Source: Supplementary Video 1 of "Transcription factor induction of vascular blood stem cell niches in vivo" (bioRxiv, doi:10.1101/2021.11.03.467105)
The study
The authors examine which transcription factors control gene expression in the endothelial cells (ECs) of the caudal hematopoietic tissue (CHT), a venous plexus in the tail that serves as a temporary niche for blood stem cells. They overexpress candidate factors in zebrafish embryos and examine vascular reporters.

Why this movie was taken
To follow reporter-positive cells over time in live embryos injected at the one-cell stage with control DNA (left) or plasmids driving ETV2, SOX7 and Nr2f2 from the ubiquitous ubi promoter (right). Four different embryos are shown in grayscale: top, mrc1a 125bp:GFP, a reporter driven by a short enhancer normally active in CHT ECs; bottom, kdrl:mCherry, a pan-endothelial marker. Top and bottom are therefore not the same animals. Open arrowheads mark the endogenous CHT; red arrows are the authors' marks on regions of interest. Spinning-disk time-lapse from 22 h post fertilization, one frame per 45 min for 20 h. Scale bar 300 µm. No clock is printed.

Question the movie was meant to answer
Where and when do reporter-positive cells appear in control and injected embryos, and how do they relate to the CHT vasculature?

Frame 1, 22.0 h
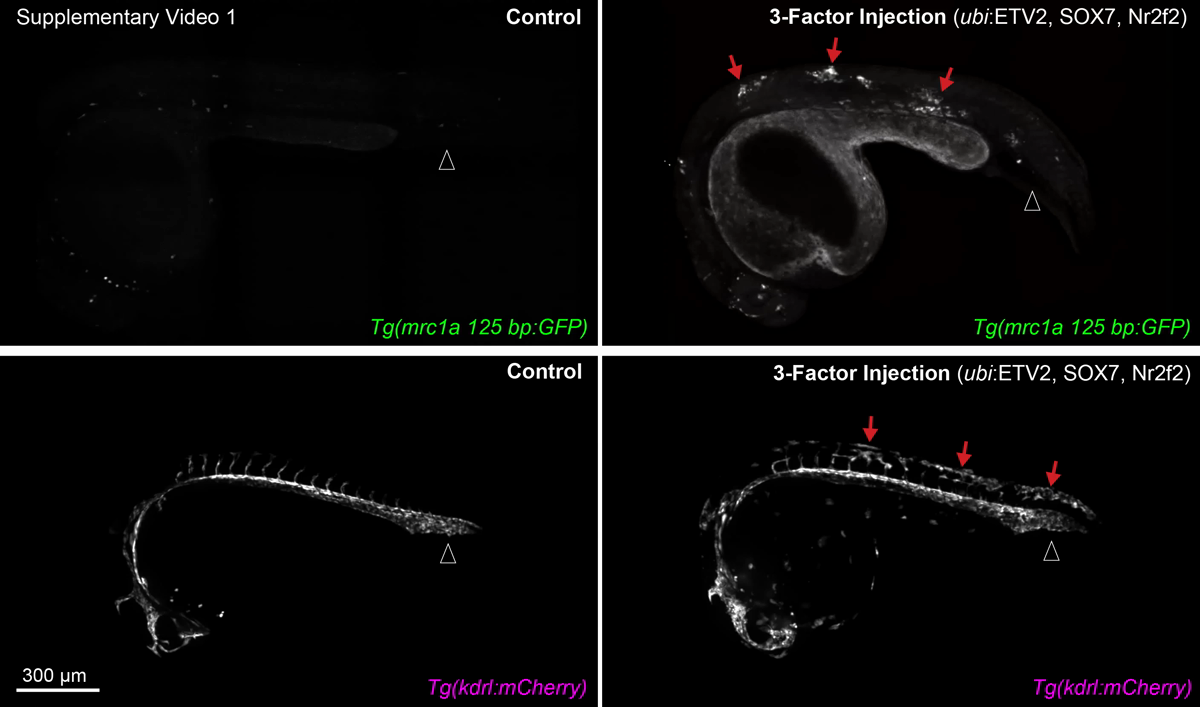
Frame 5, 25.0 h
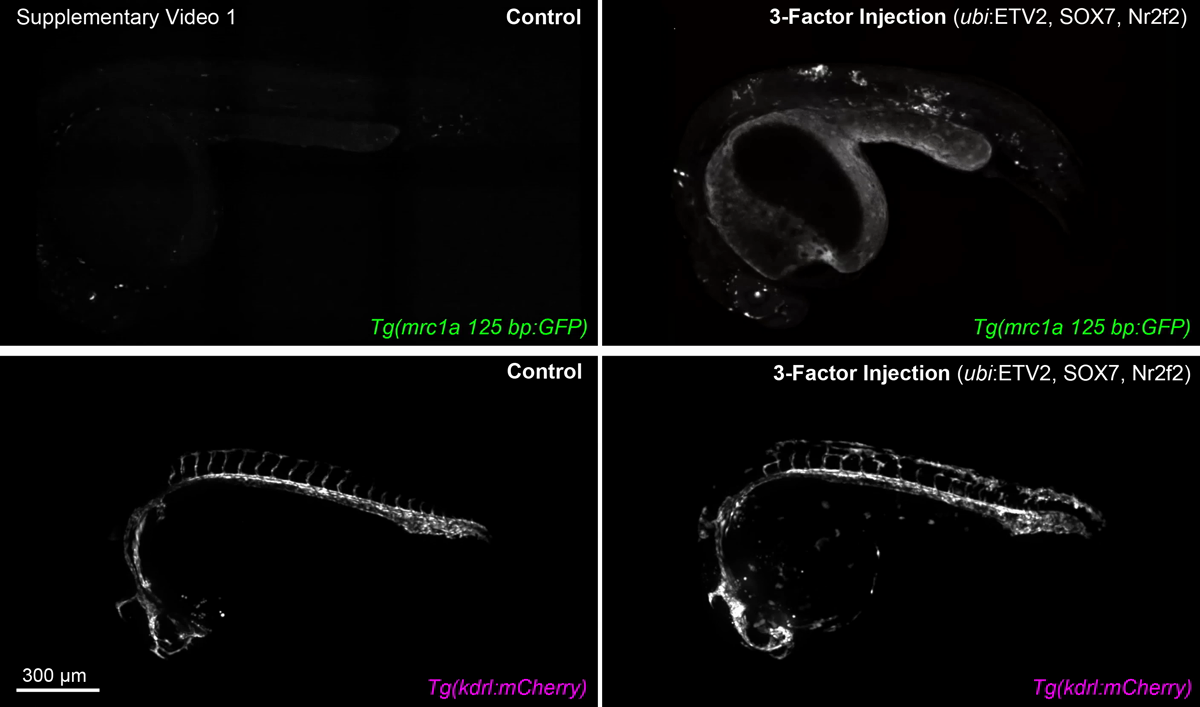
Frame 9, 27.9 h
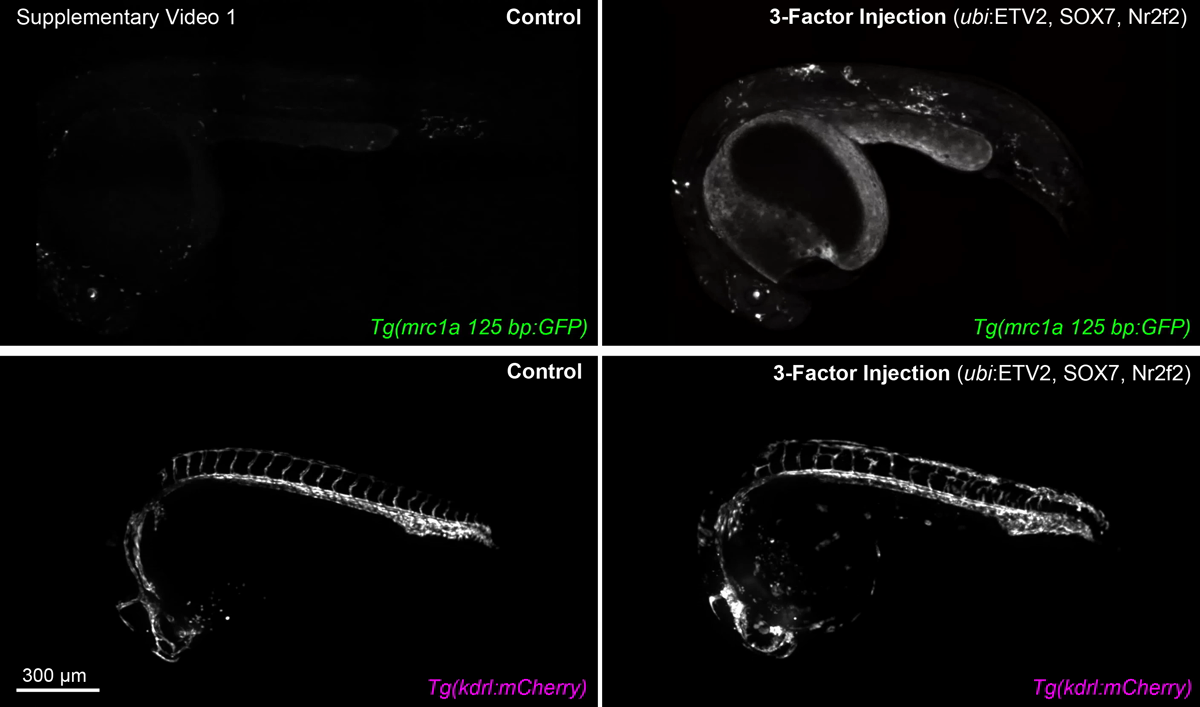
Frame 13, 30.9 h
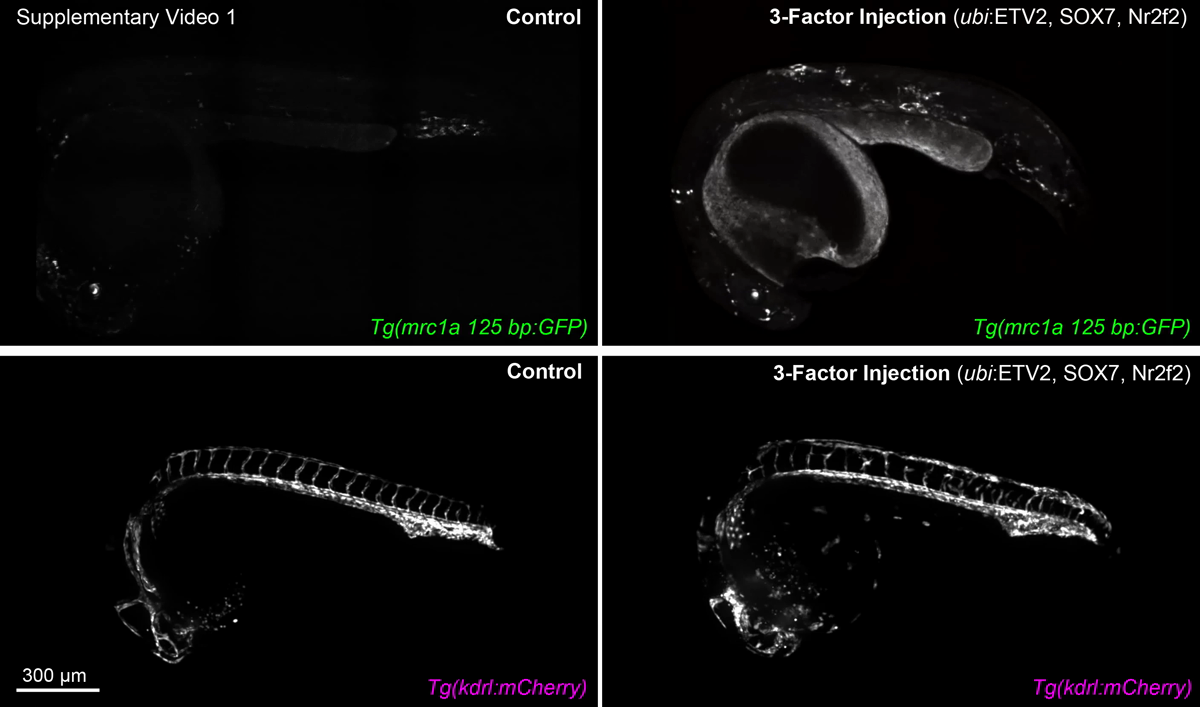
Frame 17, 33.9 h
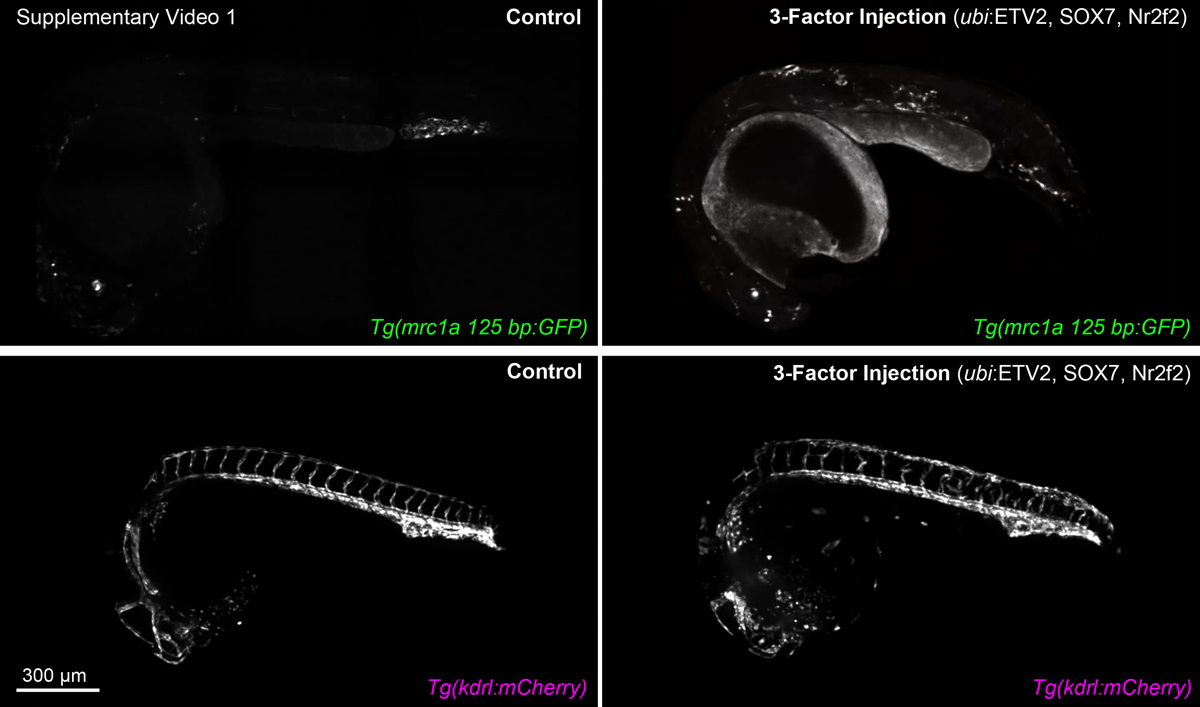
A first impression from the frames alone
The CHT enhancer switches on hours after the plexus forms and stops at a sharp anterior boundary. The frames show a kdrl-positive caudal plexus at 22 h, when mrc1a:GFP is nearly absent there. A GFP patch appears at about 25-28 h and becomes a mesh by 33.9 h. Its front fills in to the end of the yolk extension and goes no further, although axial vessels continue forward. GFP brightens behind a fixed edge instead of spreading as a front. I infer that a positional or tail-specific signal gates the enhancer after endothelial identity and plexus shape are set. Candidates are flow, caudal stromal cells, or regional BMP or posterior identity. GFP maturation explains some of the delay but not the boundary.

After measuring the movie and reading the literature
Stem-cell niche reporter lights up in tail plexus
In the one control zebrafish embryo filmed, a reporter for blood stem cell niche vessels appears cell by cell in the tail vein plexus from about 24 to 28 hours and stays almost absent from the trunk, as the paper already says, and the factors that drive it are themselves already stronger in that part of the tail at 24 hours.

The cause proposed by the first reader, a positional signal, cannot be tested here: no movie perturbs flow, BMP or stroma, and the two reporters are in different control embryos. What can be checked is when and where the reporter appears, in one control embryo.

Onset is real. At 22 h the tail has one or a few GFP spots; about ten scattered cells show by 24-25 h, and a network fills in. Pixels above threshold go from 6 to 42 at 28 h and 1449 at 42 h, while a dorsal box stays empty. The trunk limit is also real: the same rule finds 0 bright trunk pixels in the control and 148-324 in the injected embryo, though a few faint trunk spots appear late.

Two parts fail. The plexus is not finished first: kdrl signal more than doubles between 22 and 28 h as the mesh opens, and others describe a caudal vein by 24 hpf that is then remodelled. Nor is the edge fixed: it moves forward about 75 µm. I first read that as later anterior activation. My own tests weakened this: anchored to the retracting yolk tip, the lag is about 3 h at 10% but only 0.7-1.4 h at 50%; the posterior end is late too; and a tile seam with a display floor explains part of the early gap, though not the later gap.

The source paper already states the main result and cites this movie, with the trunk limit shown in the stable line. Its Extended Data Fig. 7d offers an ordinary explanation: at 24 hpf, transcripts of activators of this enhancer class, notably etv2 and sox7, look stronger in the ventral tail behind the yolk extension. Mutating Ets, Sox or NHR sites reduces activity, combined nr2f knockdown lowers GFP, and supplying the factors makes trunk vein and aorta cells positive. So trunk endothelium can respond, and local factor dose may suffice. Against that, several of these factors are broadly endothelial by 72 hpf, and what makes them caudal is unknown; a tail cue could act upstream.

Another signature gene, ifi30, is already tail-restricted at 24 hpf, before plexus sprouting, so niche identity need not wait for plexus shape. Video 3, with both reporters in one embryo, shows mostly dark trunk axial vessels.

What is left as new is small: timing numbers, and a possible middle-first filling seen in one embryo, at 20%.

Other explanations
1. An extrinsic tail cue (flow, stroma, BMP, posterior identity) gates the enhancer: about 35%, and it could act upstream of the factor dose. For: regional limit. Against: no perturbation; factors bypass it in trunk and head; flow presence alone does not fit, since trunk axial vessels should also flow (established knowledge).
2. Much of the delay is GFP accumulation and display threshold: about 50%, compatible with the best explanation. For: smooth rise, a few positive cells at 22 h, different reporters in different embryos. Against: it cannot give the trunk limit.
3. Trunk limit is wholly seam, depth or display: about 5%. Against: unseamed trunk is dark, injected trunk is detected, stable-line image agrees.
4. For the moving anterior edge: later activation 20%; yolk-tip retraction, tissue movement, seam and threshold together 80%.

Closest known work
Nearest is the source preprint 10.1101/2021.11.03.467105 (opened): same movie, onset and restriction both stated. New beyond it: only the numbers here.
PMC9325957, opened: ifi30, a CHT-signature gene, is mainly tail-plexus restricted by WISH, detectable at 24 hpf just before plexus development (about 25 hpf), highest at 48 hpf. Same place and window; different gene, mRNA rather than reporter.
PMC8564058, opened: caudal vein by 24 hpf, then remodelled to plexus; cites flow dependence of shape. No niche reporter.
PMC6026200, opened in part: plexus imaging 24-42 hpf with fli1a. No niche reporter in passages read.
PMC13370947, opened in part: stab1, stab2, mrc1a in CHT at 50 hpf; HSPCs arrive around 36 hpf; 125bp reporter minimally affected by stab2 loss. No onset series in passages read.
PMC4144922 and PMC6349860, abstracts only: nr2f1a in plexus formation; BMP-ALK3 in venous identity. Leads only.

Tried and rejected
First ROI lay below the fish; discarded except the duplicate hint. A clean anterior front was weakened by yolk-tip anchoring and slice timing. Seam alone as cause of the trunk limit was rejected. 'Plexus set at 22 h' was rejected. Repeating the anterior lag in the injected embryo failed: ectopic cells overlap. Searches for the mrc1a 1.3 kb reporter paper or a tail cue setting this limit found none, a limit of the open corpus.

